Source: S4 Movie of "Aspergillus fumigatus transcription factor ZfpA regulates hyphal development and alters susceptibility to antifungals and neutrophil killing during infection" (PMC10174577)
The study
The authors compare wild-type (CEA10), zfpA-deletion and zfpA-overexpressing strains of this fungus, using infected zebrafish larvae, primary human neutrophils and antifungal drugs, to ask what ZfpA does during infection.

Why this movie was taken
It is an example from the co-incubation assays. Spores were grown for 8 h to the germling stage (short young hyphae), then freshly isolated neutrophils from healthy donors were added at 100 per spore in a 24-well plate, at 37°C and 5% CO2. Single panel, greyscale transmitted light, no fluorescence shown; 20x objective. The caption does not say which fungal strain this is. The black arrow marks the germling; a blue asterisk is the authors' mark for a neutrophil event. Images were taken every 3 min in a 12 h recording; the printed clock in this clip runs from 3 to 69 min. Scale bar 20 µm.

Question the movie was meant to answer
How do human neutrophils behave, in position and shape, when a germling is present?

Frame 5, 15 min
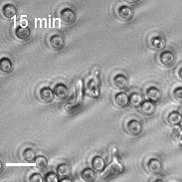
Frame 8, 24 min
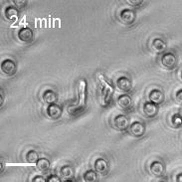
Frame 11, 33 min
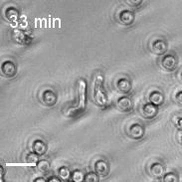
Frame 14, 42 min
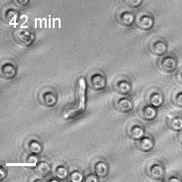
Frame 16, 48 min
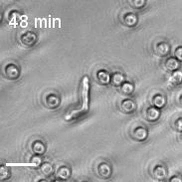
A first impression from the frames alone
Two neutrophils that had an early ragged episode and rounded up again appear to ignore the later swarm. Frames: one cell is small and refractile at 15 min, ragged at 18-21 min and round by 24 min. The second is ragged at 33-42 min and smooth from 45 min. After allowing for slow whole-field drift, a round cell stays at each of these positions through 57-69 min, while many neighbours polarise and the swarm forms less than about 60 µm away. The notes treat the raggedness as reversible activation and the non-responders as a separate matter; they appear to be the same cells. Known: neutrophils can desensitise chemoattractant receptors after stimulation. Inference: an early activation episode may leave a cell refractory to the swarm signal. The alternatives are that the cells were dying or already inert, or that this is chance. Other round cells also fail to respond, and a third cell that looked dark and contracted at 9 min did become ragged at 57 min, so the link is suggestive only.

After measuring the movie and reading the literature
Two briefly activated neutrophils sit out the swarm
In one clip, 2 of 2 human neutrophils that became ragged in place and rounded up again stayed round when a swarm formed about 50 µm away, while 0 of 14 other long-resident round cells did; why, and whether it holds beyond this clip, is untested.

The claim that activation makes a neutrophil refractory lacks its deciding tests: no second swarm-onset clip with full histories, no viability or cell-type label, no receptor or calcium read-out. What can be tested is whether the two cells are the same throughout, and whether they differ from their neighbours.

They are, and they do. Cell A was round until 12 min, refractile then ragged at 15-21 min, and round from 24. Cell B was round until 30, ragged at 33-42, and smooth by about 51. Drift-following strips show each at one site throughout. After the first contact with the germling at 57 min, 2 of 2 of these cells kept a round ring in place through 69 min, while 0 of 14 other long-resident round cells did, under one fixed rule and by eye. Distance does not explain it: A and B lay 56 and 48 µm from the germling, and reacting controls 17-68 µm. Fisher p is 0.008, post hoc. The first reader's caution that other round cells also failed to respond does not hold for scorable residents of this clip.

Several results go the other way. Cell C contracted for one frame at 9 min, yet responded (2/3 vs 0/13, p = 0.025). A right-edge cell may have been ragged, rounded and responded (p = 0.044). The elongated cell beside the germling seems to round at 42 min and may then join the swarm; counting it too gives 2/5 vs 0/13, p = 0.065. The last two identities are uncertain, but the claim must stay narrow: multi-frame ragged episodes in place. In S1-S3, 11 of 14 hand-picked round cells stayed round for 69 min in swarming fields with no seen episode. They were picked for being quiet, so this is no base rate, but silence clearly does not require a seen earlier activation. My automated search there was unvalidated.

The cause is open. Receptor desensitisation is well established and GRK2 limits mouse swarms, though inside aggregates. Mechanically deprimed human neutrophils can be primed again, so rounding up is not itself refractoriness. Damage, early death or a contaminating eosinophil would look alike here.

The source paper describes collective shape change and germling outcomes in Fig 3, and bulk neutrophil outputs in Fig 4, not single-cell histories.

Verdict: the observation is confirmed; the association is suggestive in one clip; the mechanism is untested. Scoring every cell in the full 12 h recordings, with a viability dye and distance-matched controls, would decide it.

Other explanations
(1) Chance pairing with ordinary non-responders, about 40%. For: 11 of 14 hand-picked round cells in S1-S3 stayed round beside swarms with no seen episode. Against: 0 of 14 residents of S4 itself were silent. The S1-S3 sample was selected for still being round at time 0, includes two small or out-of-focus objects, and its history is unseen, so it is no fair base rate.
(2) Damaged, dying or contaminating cells (e.g. an eosinophil), about 30%. For: ragged, bleb-like look; no viability or lineage marker. Against: smooth ring recovered, no visible lysis; interior frame-to-frame correlation 0.79-0.90 after 57 min is like resting neighbours, which does not prove life.
(3) Identity swap or visiting motile cell, about 5%. Against: no round cell under the ragged one, drift-matched position, gradual recovery of B.
(4) Out of signal range, under 5%. Against: controls at 50-68 µm reacted.
(5) Drift, focus or frame artefact, under 3%. Against: episodes are single-cell and at different times. 
Rivals 4 and 5 overlap with 1, so the figures are approximate.

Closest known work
Nearest: PMC9038224 (review, passages opened). Same: neutrophils stimulated once become less responsive; GRK2 desensitises LTB4R1 and CXCR2 and limits swarming. Differs: mouse cells that arrest inside aggregates at high attractant. Left as new: two isolated human bystanders with a visible earlier episode that did not respond to a later swarm; mechanism not shown. 
PMC8648768 (opened): commentary on the same Kienle 2021 work; same differences. 
PMC5470826 (passages opened): primed human neutrophils return to rest in 40-120 min; cells deprimed mechanically can be chemically reprimed. Same: reversible activation. Differs: no swarm, and it argues that rounding up alone need not mean refractory. 
PMC9576560, PMC12256248, PMC7184738 (passages opened): swarming to Candida; the passages found had no analysis by earlier single-cell activation. 
PMC8298094 (abstract only): pioneer neutrophils in zebrafish swarms; a different role.

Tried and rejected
Phase-correlation and vote-based drift replaced by cell A's own drift. Ring-radius fits jumped between centres; no size claim. Automated search for in-place ragged gaps in S1-S3: fragmented tracks, stage jitter, S3 detector failure, never validated on a known case; of 20 candidate gaps none showed a clear round-ragged-round episode, but I treat this as uninformative. Interior correlation as a sign of life did not separate A or B from neighbours. Literature searches for non-responding or refractory single neutrophils in swarms found no direct match.

